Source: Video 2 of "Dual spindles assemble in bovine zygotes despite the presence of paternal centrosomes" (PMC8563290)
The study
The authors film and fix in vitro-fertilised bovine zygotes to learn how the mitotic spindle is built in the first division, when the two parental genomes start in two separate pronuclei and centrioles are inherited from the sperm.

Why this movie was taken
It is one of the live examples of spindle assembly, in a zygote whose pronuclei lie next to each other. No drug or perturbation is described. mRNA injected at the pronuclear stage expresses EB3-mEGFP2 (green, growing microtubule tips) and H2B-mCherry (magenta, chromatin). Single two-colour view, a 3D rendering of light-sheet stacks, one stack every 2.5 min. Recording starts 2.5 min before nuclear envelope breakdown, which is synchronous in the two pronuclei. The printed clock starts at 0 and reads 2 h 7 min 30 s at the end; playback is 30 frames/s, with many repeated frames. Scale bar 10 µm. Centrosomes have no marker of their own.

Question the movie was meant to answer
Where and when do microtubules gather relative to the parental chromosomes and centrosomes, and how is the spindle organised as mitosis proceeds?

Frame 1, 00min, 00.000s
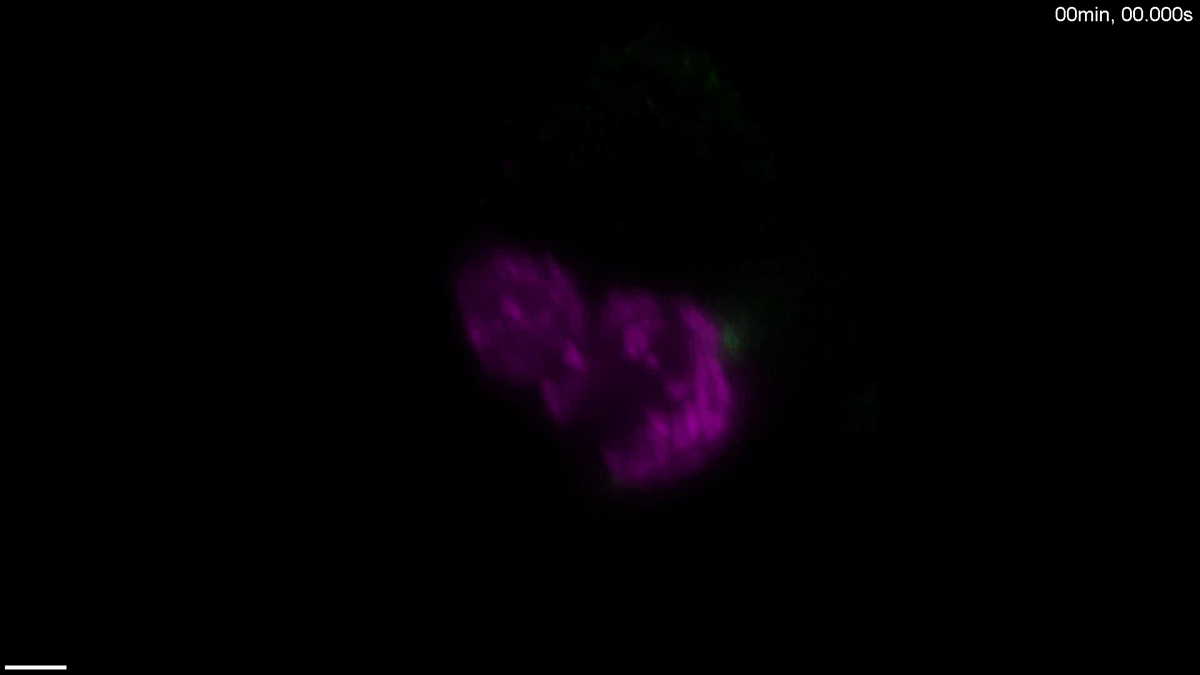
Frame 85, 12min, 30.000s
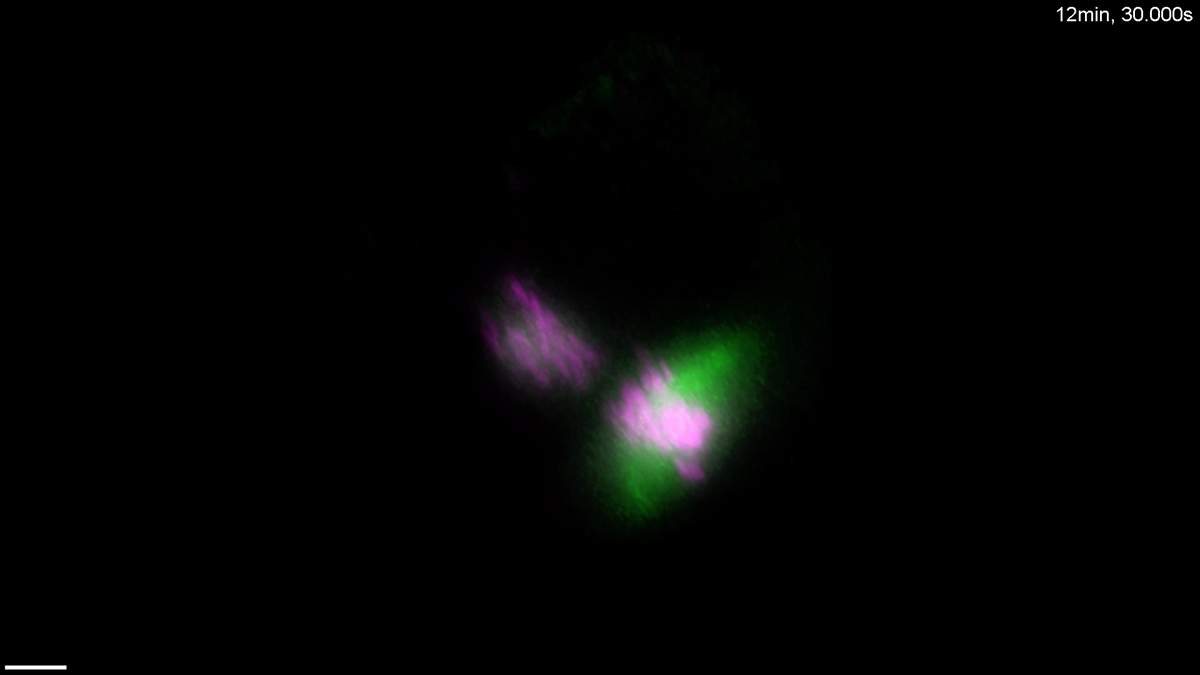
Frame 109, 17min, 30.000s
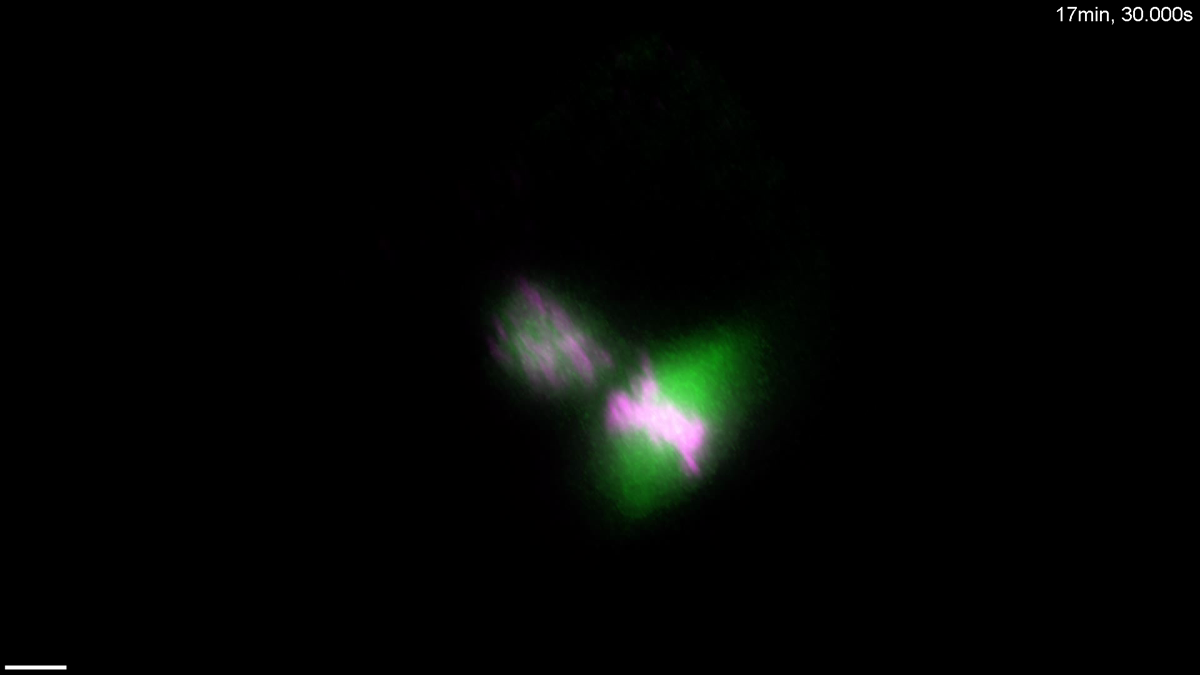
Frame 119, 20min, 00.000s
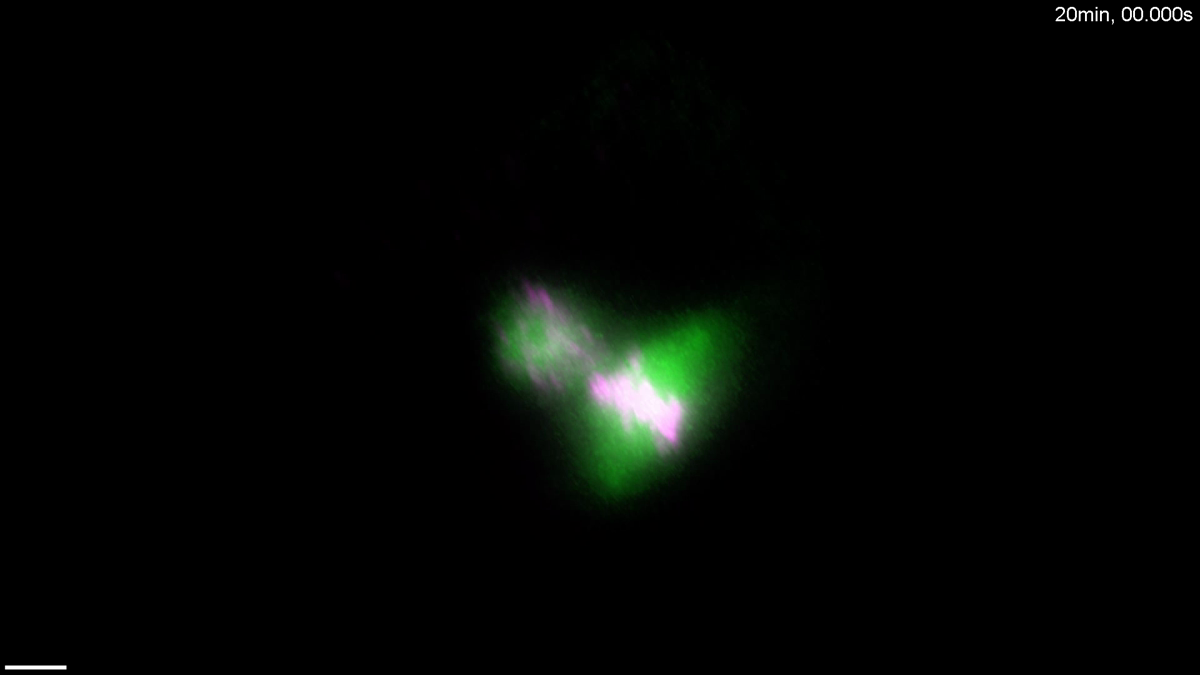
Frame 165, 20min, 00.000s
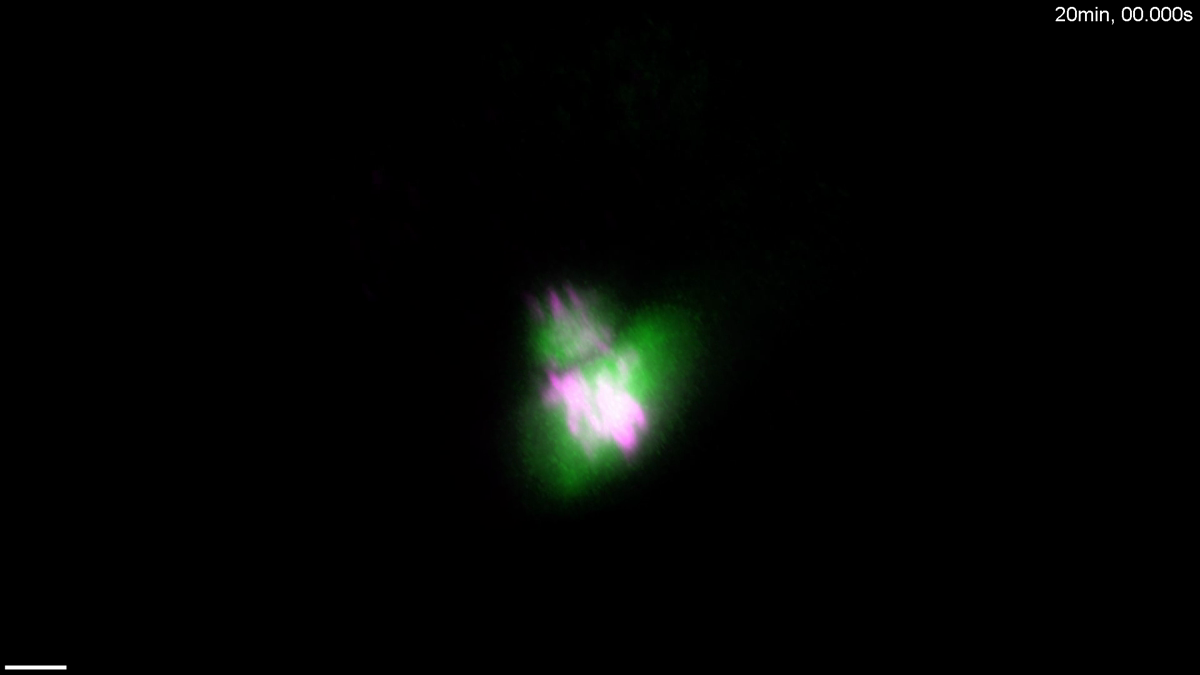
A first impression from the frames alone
Both early poles serve one genome, while the other gains microtubules later and without visible poles. Seen: by 5 min two EB3 foci flank the chromatin of one former pronucleus and grow into a bipolar array. EB3 around the adjoining genome stays weak, then rises among its chromosomes between 12.5 and 20 min, with no clear focus and a dim gap to the main spindle until about 20 min. Known: chromatin can promote microtubule assembly, and bovine zygotes are reported to form a spindle around each genome. Inference: the two genomes use different routes, one led by centrosomes and one by chromatin, because both centrosomes sit at the same pronucleus. The unusual part is how unequal and out of step the arrays are although envelope breakdown is synchronous.

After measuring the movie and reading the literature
One genome starts its spindle without centrosomes
In one cow zygote both presumed centrosomes sit beside one parental genome, and the other genome gathers microtubules a little later with no visible pole before the two arrays merge, which the source paper itself describes and draws.

The first mitosis of a bovine zygote must bring together two genomes that begin in separate pronuclei, using two centrosomes from the sperm. What cannot be tested in this movie comes first: centrosomes carry no marker, single microtubule tips are not resolved at 2.5 min, and nothing was perturbed. Everything below concerns one zygote.

The observation holds in that zygote. Two EB3 foci are visible before envelope breakdown, on opposite sides of the right pronucleus, within about 0.6 µm of its chromatin and 14-16 µm from the left chromatin. They become the ends of the first spindle. The same search finds no comparable focus at the left genome. After diffuse filling of both nuclear volumes, left EB3 halves at 7.5 min, then climbs from 10 to 20 min while increasingly matching the chromosomes. A dim zone separates the arrays until about 20 min.

Three measurements temper the reader's account. The foci precede envelope breakdown. Left chromatin is also dimmer, about 0.4 of right, so raw brightness exaggerates the imbalance. And EB3 per chromatin is near equal at 5 min and again at 20 min; the left value is about 0.4 of the right at 10 min, in all nine segmentations tried. Fixed attenuation cannot give that dip and recovery, so a brief lag is probably real, though values are rendered, some chromatin is clipped late, and chromosomes at the interface may be misassigned. 'Led by centrosomes' is also too strong for the first array: the authors find that bulk microtubules gather near chromosomes even with centrosomes present.

The best explanation, at about 85%, is that both centrosomes stayed with one pronucleus and the other genome built an array around its chromosomes. Local nucleation is inferred here; equal regrowth at chromosomes and centrosomes after nocodazole washout in other zygotes supports it.

None of this is new. The paper calls this zygote 'one striking example' and says both centrosomes were on opposite sides of only one pronucleus, and the second genome nucleated microtubules independently of centrosomes before merging pole by pole. Figure 3 B marks the centrosomes and draws the centrosome-free array; Figure S4 D shows EB3 alone. None of the four other movies, covering two other zygotes, repeats the arrangement. Bovine and human studies that I opened discuss dual or private spindles, not this configuration in the passages read.

What I did not find plotted is the per-genome time course: filling, loss, brief lag, catch-up. It would need more such zygotes, a centriole marker and raw stacks. The finding scores low because the authors already report and explain it.

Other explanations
(a) Left microtubules enter from the right spindle: about 7%. Against: left signal rises as a separate centred body with a minimum between arrays at 10-17.5 min. For: comets are not resolved and the genomes adjoin; the minimum never reaches background. 
(b) Depth, scattering or display: about 50% as a contributor to the raw brightness difference, about 10% as the cause of the lag. For: left H2B is also dimmer. Against: the left/right EB3-per-H2B ratio falls to 0.39-0.47 at 10 min and recovers in all 9 segmentations, which fixed attenuation cannot do. 
(c) Undetected staggered NEBD: about 3%. Against: EB3 enters both volumes between the same two stacks; a stagger under 2.5 min cannot be excluded. 
(d) A hidden weak centrosome in the left array: about 5%; no focus found, but no marker. 
(e) The left signal at 2.5-5 min is free EB3 filling the nuclear volume rather than microtubules: about 65%, for that phase only; diffuse and poorly correlated with chromatin at 2.5 min (0.13), although already 0.47 at 5 min.

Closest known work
PMC8563290 (opened): the source and nearest paper; same zygote, same observation, same explanation. Left over: only the per-genome EB3 time course. 
PMC9528162 (opened, passages): bovine live imaging and haplotyping, private parental spindles that normally fuse; cites the source; the passages read do not treat both centrosomes at one genome with a delayed second array. 
PMC11199590 (opened, passages): human zygotes, low-aspect, dual-looking spindles and centrosome position by gamma-tubulin staining; not the same configuration. 
Reichmann 2018 (mouse dual spindles) and Cavazza 2021 were seen only as citations, not opened.

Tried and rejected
Depth or display as the whole explanation: not enough, because the per-chromatin ratio falls and recovers in 9 of 9 segmentations; it may still contribute to raw brightness. Repeated frames and camera rotation as a source of change: checked by frame differencing. Saturation: the count of saturated green pixels is about flat to 20 min (358-430; printed text and scale bar by inference) and rises from 22.5 min, so later times were not used for ratios; right H2B clipping rises to 9% by 20 min. A raw-peak search was swamped by the scale bar and was replaced by a cropped difference-of-Gaussians search that finds the two visible foci. Video 1 as a control: both asters are detected at the junction, but staggered NEBD prevents a timing comparison. Segmentation weak point: H2B left/right changes from about 0.7 to 0.4 between 2.5 and 5 min, so chromosomes near the interface may be assigned to the wrong genome.

